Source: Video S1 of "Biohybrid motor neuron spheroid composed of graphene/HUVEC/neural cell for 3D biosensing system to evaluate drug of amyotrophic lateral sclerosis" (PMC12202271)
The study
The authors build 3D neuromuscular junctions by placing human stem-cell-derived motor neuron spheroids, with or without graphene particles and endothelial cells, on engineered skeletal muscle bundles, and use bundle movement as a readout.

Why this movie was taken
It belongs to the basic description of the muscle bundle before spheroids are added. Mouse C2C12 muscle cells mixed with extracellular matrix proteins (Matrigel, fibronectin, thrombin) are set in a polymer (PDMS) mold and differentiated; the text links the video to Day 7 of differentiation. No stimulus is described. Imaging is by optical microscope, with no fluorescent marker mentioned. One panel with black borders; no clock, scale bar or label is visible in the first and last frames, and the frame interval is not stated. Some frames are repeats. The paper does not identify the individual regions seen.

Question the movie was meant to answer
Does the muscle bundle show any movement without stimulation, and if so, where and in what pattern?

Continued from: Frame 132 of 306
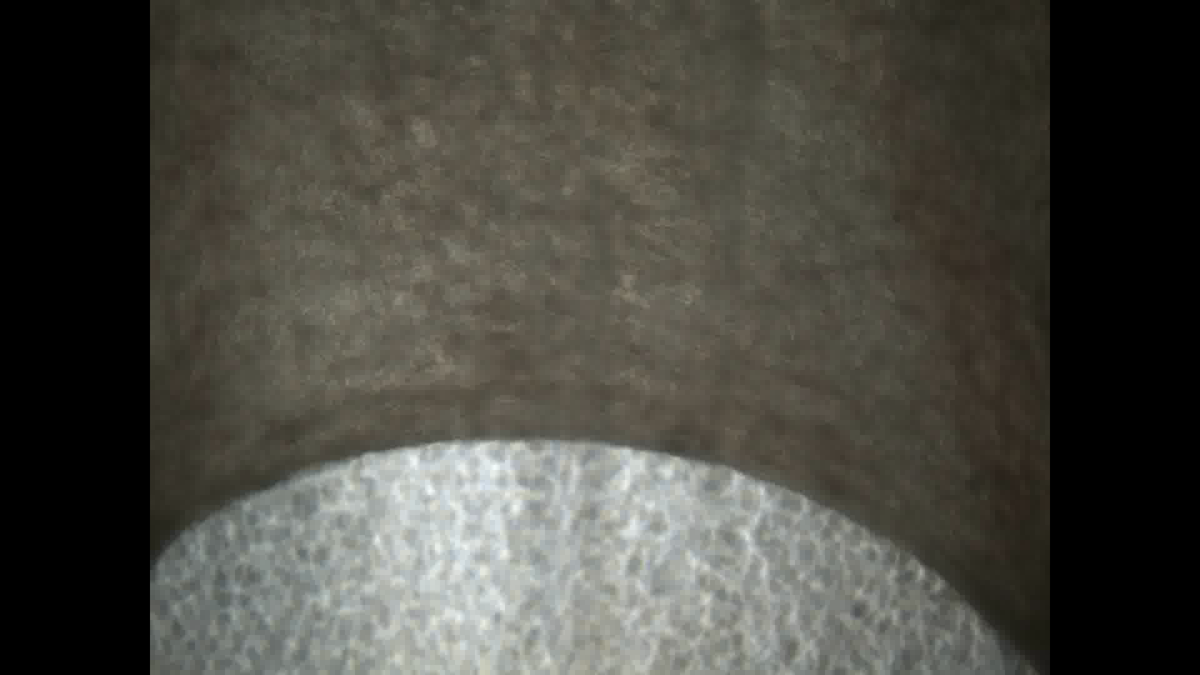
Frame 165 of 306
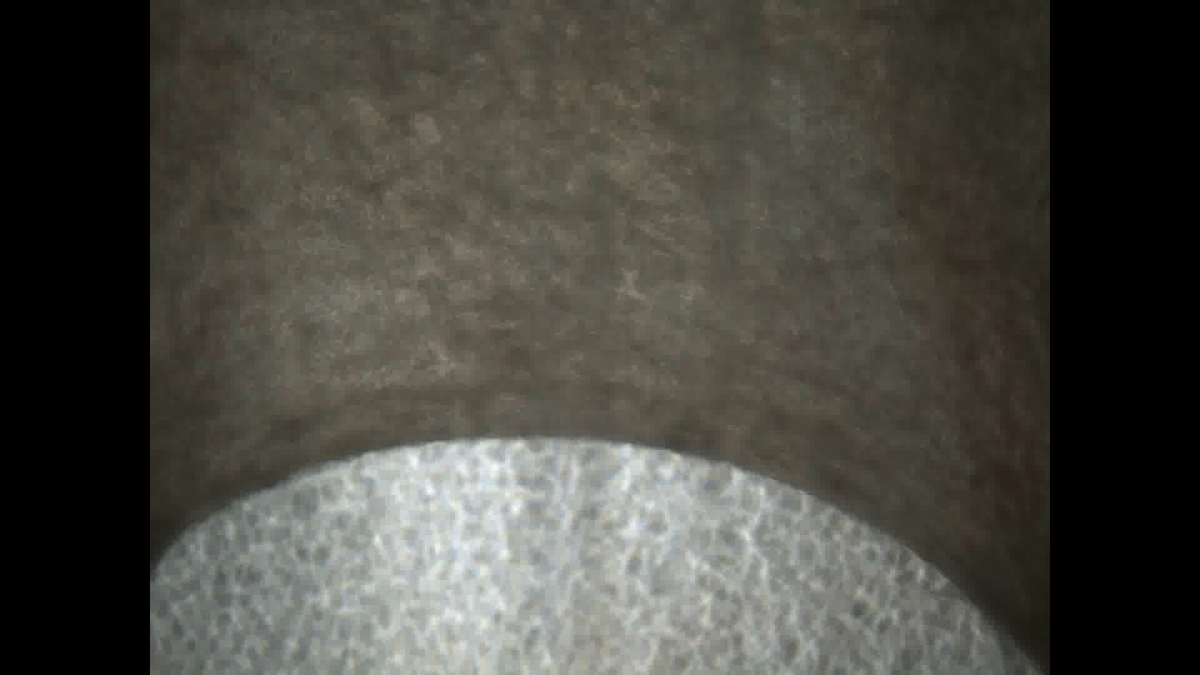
The bundle rests after frame 132, then makes another clear pull toward the longer shoulder. The margin and central landmarks hold still through about frame 147, and the margin may dip a hair toward the opening at frame 151. By frame 155 all the visible tissue has moved sideways and slightly inward by about 0.9% of the field's width, about as far as at frame 65, while the mesh keeps its place. By frame 162 the sideways shift has roughly halved, but the inward shift remains, and the tissue is still displaced at frame 165.

This probably is the same muscle firing again, 27 frames after its last pull; the last four are 33, 30 and 27 frames apart, which strengthens the idea of a repeating beat. Unlike earlier twitches, this one has not recoiled fully within two sampled images. Relaxation may be slower this time, or a second pull may be holding the tissue inward as the first lets go. The sideways part fading before the inward part suggests that the two components are not released together.

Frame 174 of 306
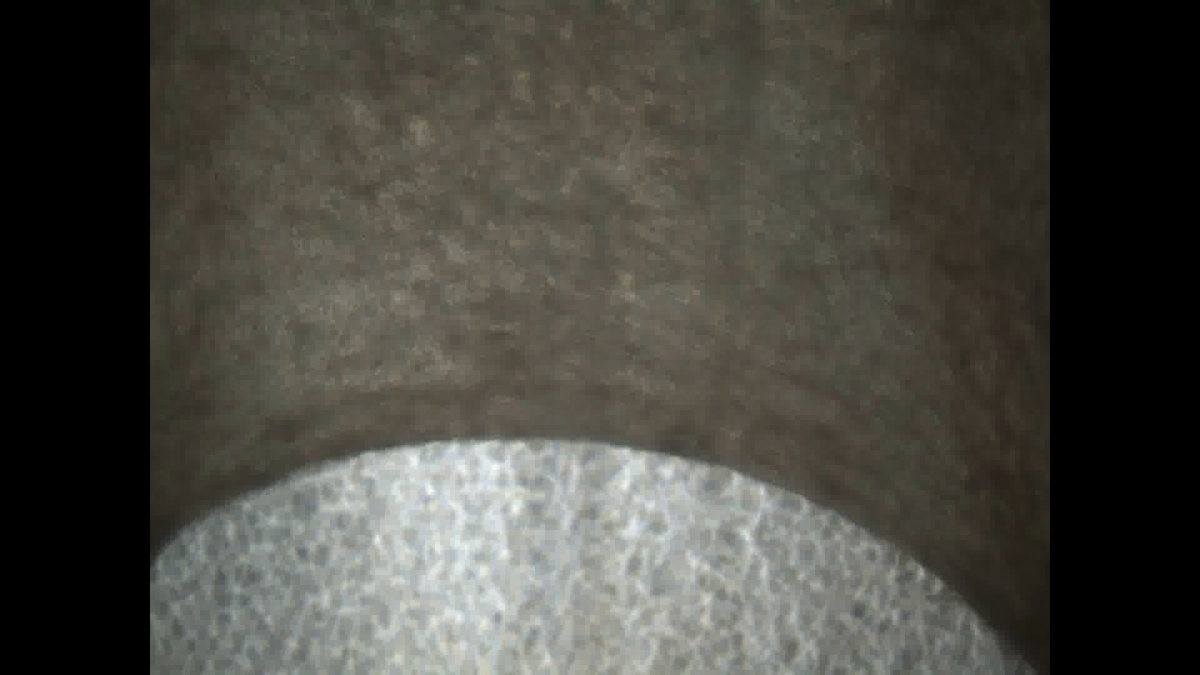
The bundle reverses direction before its last pull has fully recoiled. By frame 166 all the visible tissue has swung toward the shorter shoulder and deeper into the bundle, and by frame 170 it has gone farther, to about 2% of the field's width, the largest movement so far. The shorter shoulder and the crest draw well into the tissue and uncover more of the opening, while the longer shoulder's margin stays nearly in place as its tissue slides along it. By frame 174 almost all of this has recoiled, and the mesh has stayed put.

Displacement is greatest deep in the bundle on the shorter-shoulder side, so the pull probably comes from myotubes beyond that side, opposite to those behind the earlier beats. The bundle therefore seems to hold at least two strong sources of pull. The growth from frame 166 to 170 could mean that more myotubes joined, or that a second depolarization added force before calcium had been cleared; an ordinary smooth rise sampled twice would look the same. The opposite pull follows directly on the last beat, so stretch of this muscle or spread of depolarization may have helped trigger it, or the timing may be chance. A disturbance from outside the field cannot be excluded.

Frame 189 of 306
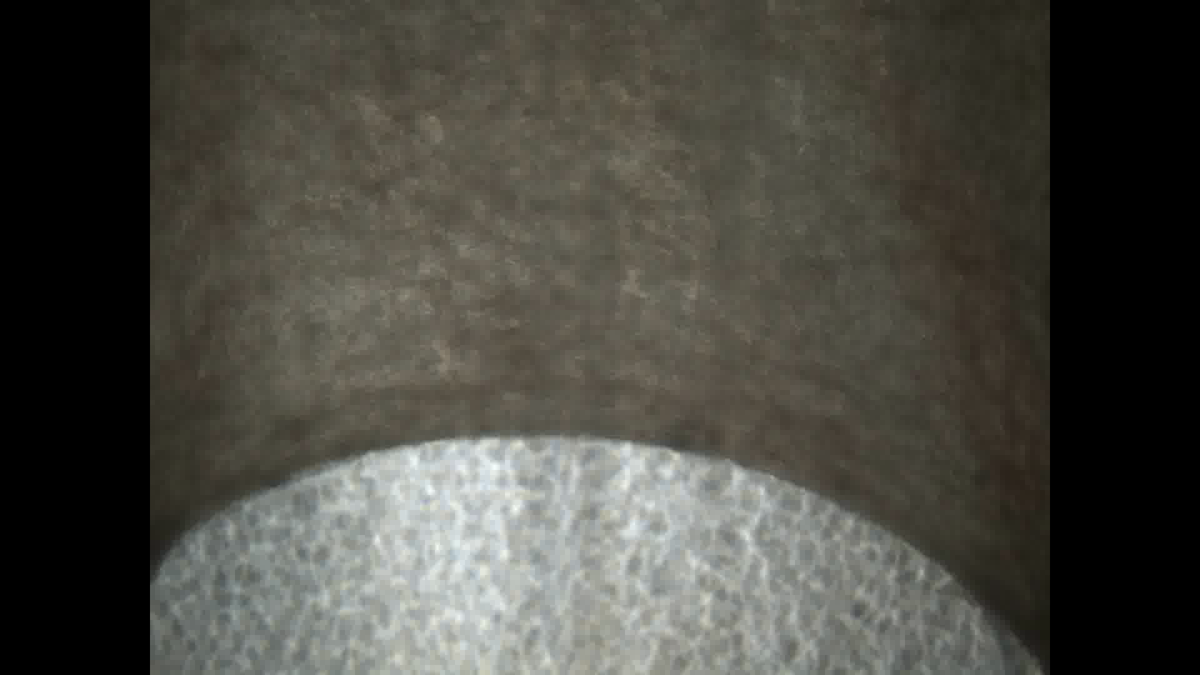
The bundle settles after its large reversed pull, then is drawn toward the longer shoulder again. At frame 174 the tissue still lies slightly on the shorter-shoulder side; most of that is gone by frame 177, which fits relaxation and elastic recoil finishing a little late. By frame 185 all the visible tissue has moved sideways toward the longer shoulder, and by frame 189 it has gone farther and mainly deeper, to about 1.1% of the field's width. The crest and that shoulder draw away from the opening, and the mesh stays put. Recoil has not yet been seen.

The sideways part leads and the inward part follows. This fits the nearly pure sideways shifts at frames 20 and 98, which may be the same kind of twitch caught early. Myotubes recruited in sequence, or matrix slack taken up in one direction first, could produce that order. The pull begins about 30 frames after the one at frame 155, so the reversed movement in between did not visibly reset the beat. That suggests that the muscle behind the beat depolarizes on its own cycle, separately from the opposing muscle.

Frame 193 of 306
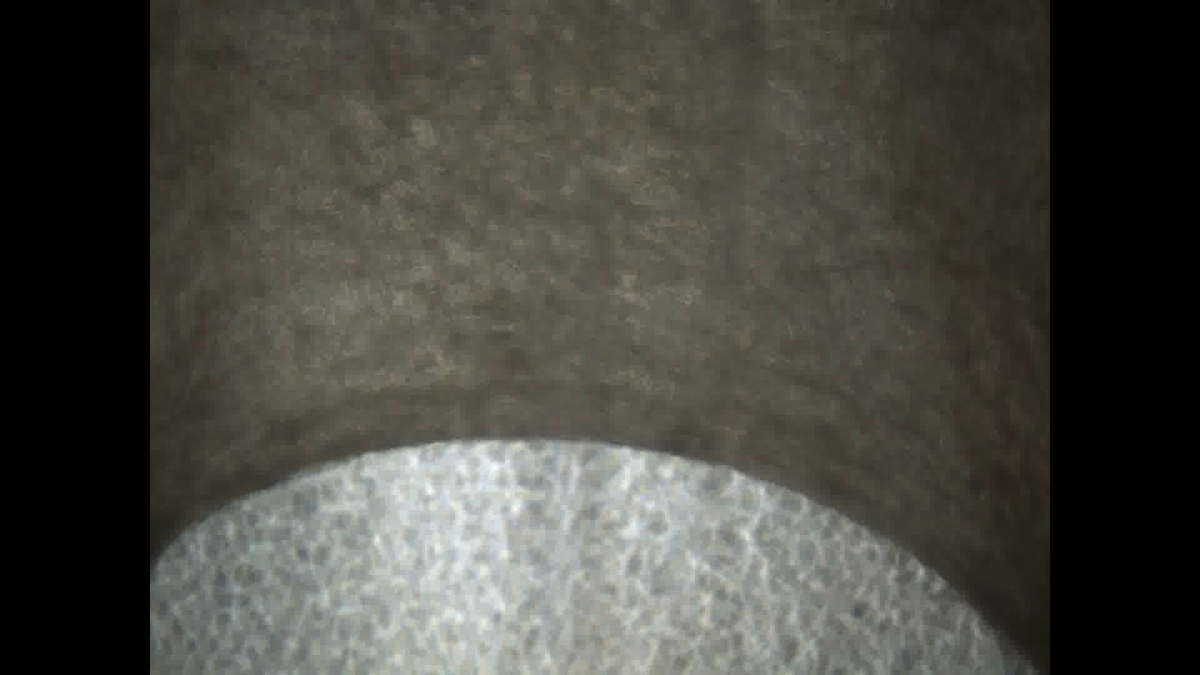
The bundle recoils, so the pull that began at frame 185 now has its return phase. By frame 193 all the visible tissue has slid back, away from the longer shoulder and toward the opening, and the crest and that shoulder have returned to their resting line. At the far end of the shorter shoulder the tissue withdraws from the bit of opening it had covered. The mesh does not change, so the tissue itself is moving.

The return within one sampled image makes lasting remodelling an unlikely cause and fits another spontaneous twitch: probably calcium re-entered the sarcoplasmic reticulum, cross-bridges let go, and the stretched matrix pulled the tissue back. A fresh pull from the opposite side could look the same, but the tissue does not overshoot as it did at frame 166. Landmarks on both sides of the crest return nearly together, as expected of a sheet released from a pull outside the field. Whether deep tissue also led the recoil cannot be told.

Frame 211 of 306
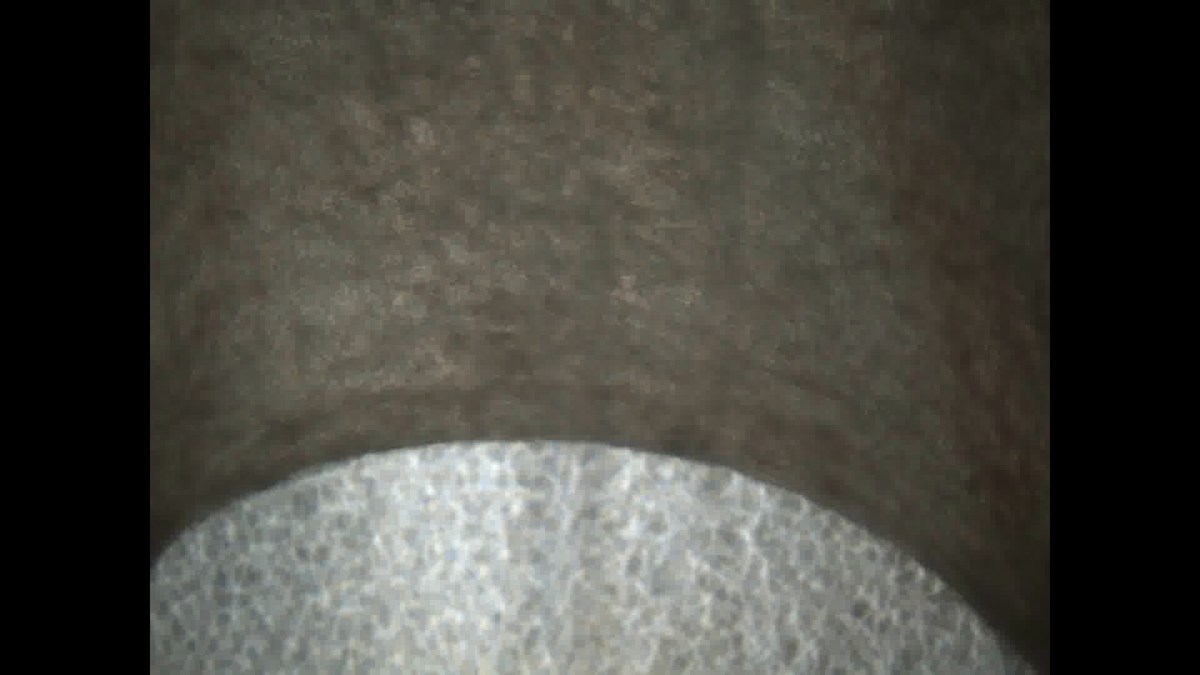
The bundle is at rest after its recoil. From frame 193 to frame 211 the crest, both shoulders and the central landmarks keep the positions they recoiled to, with no change larger than the flicker between neighbouring frames.

This stillness helps explain the last recoil. If a fresh contraction from the opposite side had pulled the tissue back, its own relaxation should have let the tissue shift again, and no such shift is seen. Passive return is therefore the more likely cause: cross-bridges probably released and stretched matrix restored the resting balance of tension, with no visible late creep. A long-held opposing pull cannot be fully excluded.

The muscle behind the beat has not visibly fired since frame 185. With spacings of 27 to 33 frames so far, this rest is no longer than earlier ones and gives no sign that the beat has stopped. Brief twitches falling between sampled images, or uncoordinated activity in a few myotubes, could still have been missed.

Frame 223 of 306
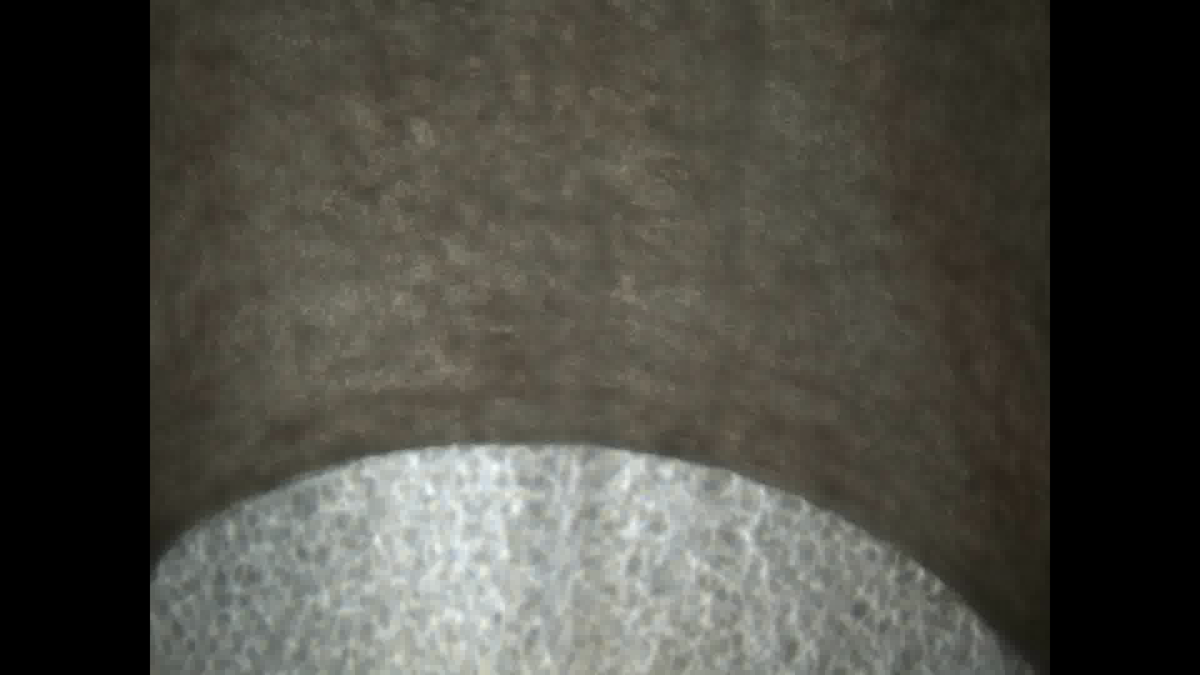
The bundle twitches again in its usual direction, then its margin makes a different, smaller movement. By frame 212 all the visible tissue has moved toward the longer shoulder and deeper by about 1.2% of the field's width, drawing the crest and that shoulder away from the opening. By frame 215 it is back, while the mesh stays put. This matches the pulls at frames 65, 128 and 189, so the same muscle has probably fired again, with a short calcium pulse and quick elastic recoil. It comes 27 frames after the previous onset. The six pulls from frame 65 to 212 are therefore 27 to 33 frames apart, close to a steady beat given the coarse sampling. A self-exciting group of myotubes is a likely source.

After a pause through about frame 221, the margin dips slightly into the opening at frame 223, most near the crest, with deep landmarks almost still. That resembles the movement at frame 43 and could mean that myotubes aligned with the edge are shortening and flattening the arc. If so, edge muscle can act separately from the beat despite sharing a matrix. Loss of some inward tension could also lower the crest. The dip is only about 0.2% of the field's width and its recoil has not been seen, so a contraction remains tentative.

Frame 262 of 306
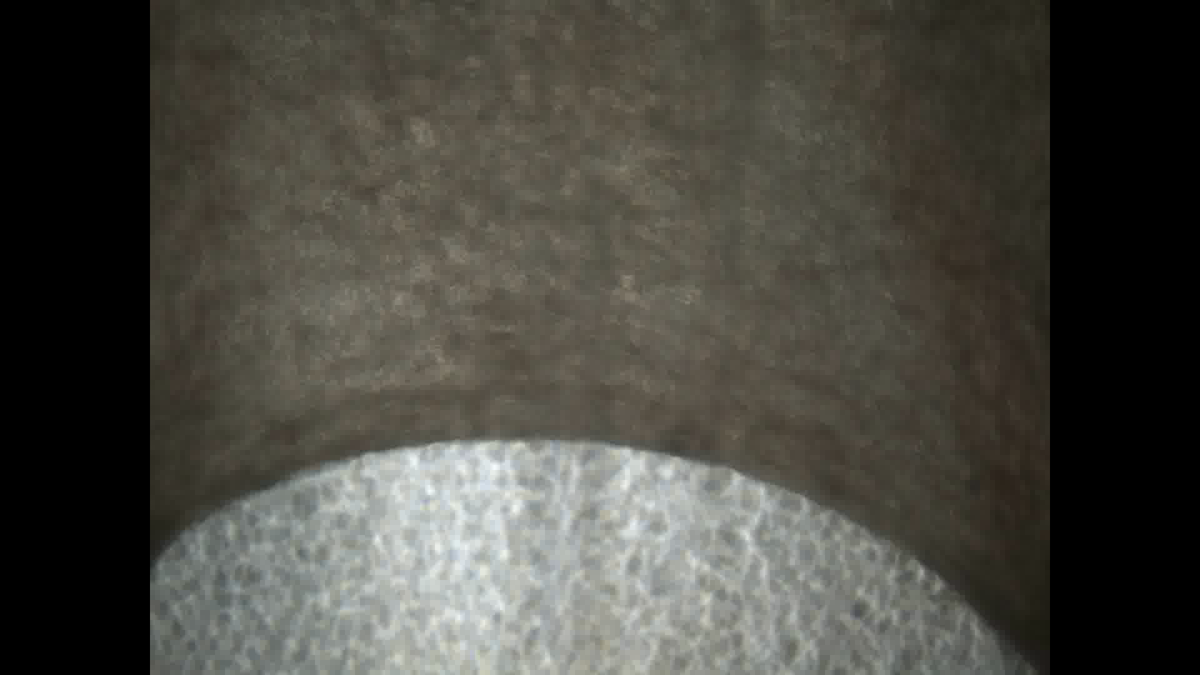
The muscle along the bundle's margin probably completes a small contraction and then makes a similar one. The margin, which had dipped into the opening at frame 223, is drawn back by frame 229. It dips about as far again at frame 248 and is nearly back by frame 251, fully by frame 255. Each time the shift is greatest just inside the crest and fades with depth, and the mesh stays still.

The return strengthens the case that the dip at frame 223 was a twitch. The repeat fits myotubes aligned with the edge shortening, flattening the arc, then relaxing as the stretched matrix restores its shape. Loss and recovery of an inward pull from deeper muscle remains possible, but that should also have shifted the central tissue strongly. The fading with depth therefore favours a local source. Both dips are small, and the second is caught in only one sampled image, so its duration and peak are unknown.

No usual pull toward the longer shoulder is caught here. After spacings of 27 to 33 frames one was expected near frame 240; only a faint sideways shift is seen at frame 232. The beat was probably skipped or weakened, though no fresh image exists between frames 232 and 240, so a brief twitch could have been missed.

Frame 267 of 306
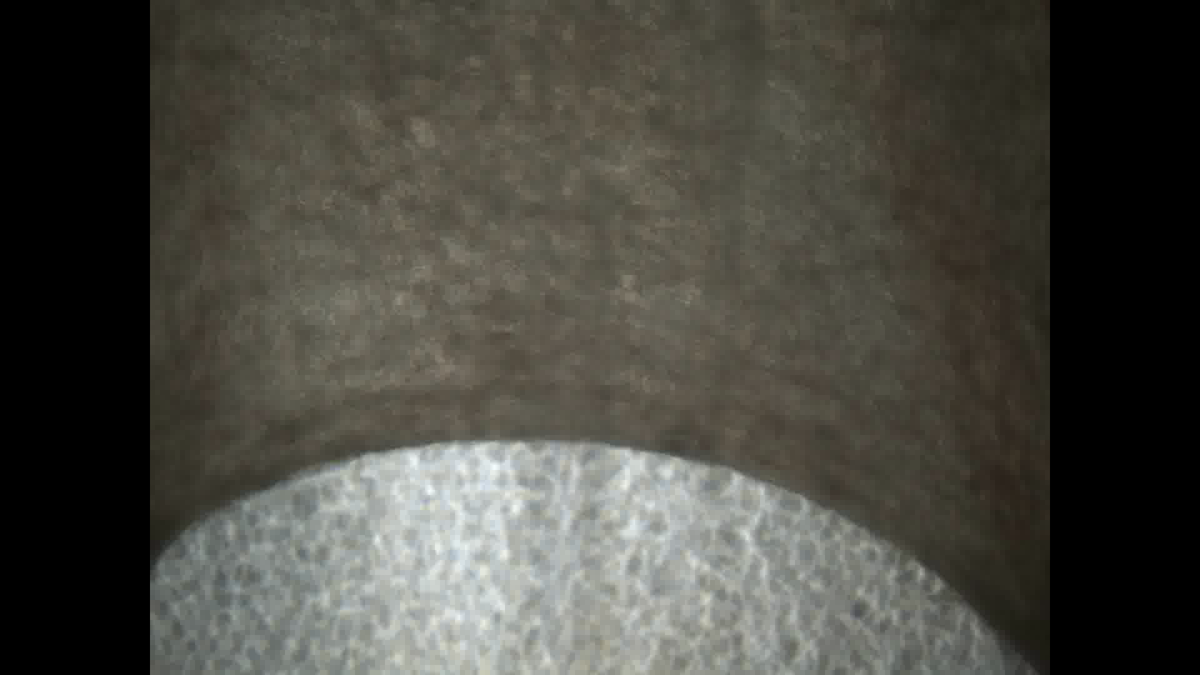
The bundle makes its usual pull again without any described stimulus. By frame 263 all the visible tissue has moved toward the longer shoulder and deeper by about 1% of the field's width, and the crest and that shoulder draw away from the opening. By frame 267 the margin and landmarks are back, and the mesh has stayed put.

The direction and size match the pulls at frames 65, 128, 189 and 212, so the same muscle has probably fired again, with a short calcium pulse followed by elastic recoil. It comes 51 frames after the last one, a little less than two of the usual intervals, which fits one beat skipped or missed and a source that is still cycling. Because it follows two edge dips that faded with depth, it supports separate sources of pull acting at different times. Sideways and inward parts are already present together at frame 263, so this event cannot show which came first. Peak and hold time are also unknown, since the movement is caught in a single sampled image.

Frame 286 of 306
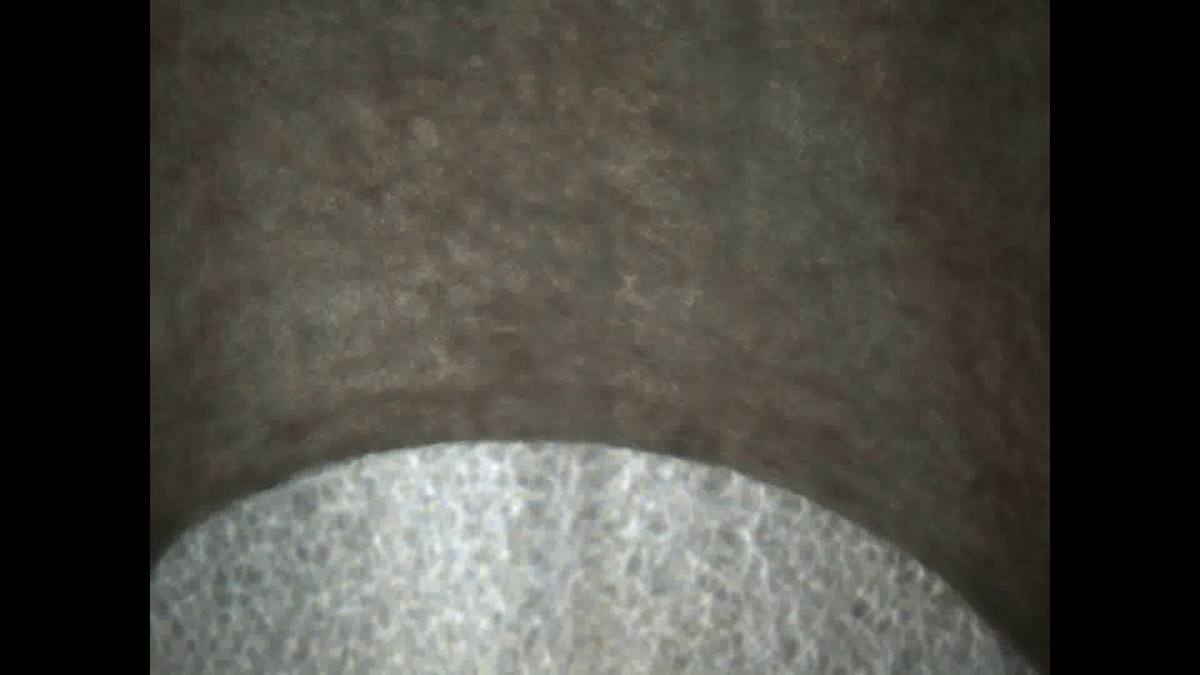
The bundle rests after its pull at frame 263, then begins to move again. From frame 267 through frame 283 the crest, both shoulders and the central landmarks keep the positions they recoiled to within a hair. The lack of late creep supports passive recoil: relaxed myotubes probably leave the stretched matrix and steady cell traction to set the arch's shape.

At frame 286 all the visible tissue has shifted toward the longer shoulder by about 0.4% of the field's width, while the crest barely changes and the mesh stays still. The shift is small but uniform across the tissue, much like the one at frame 98. It probably is either a weak pull by the same muscle or the early, sideways part of a full one. It comes 23 frames after frame 263, a little sooner than the usual spacing. It appears in only one sampled image so far, and no return has been seen.

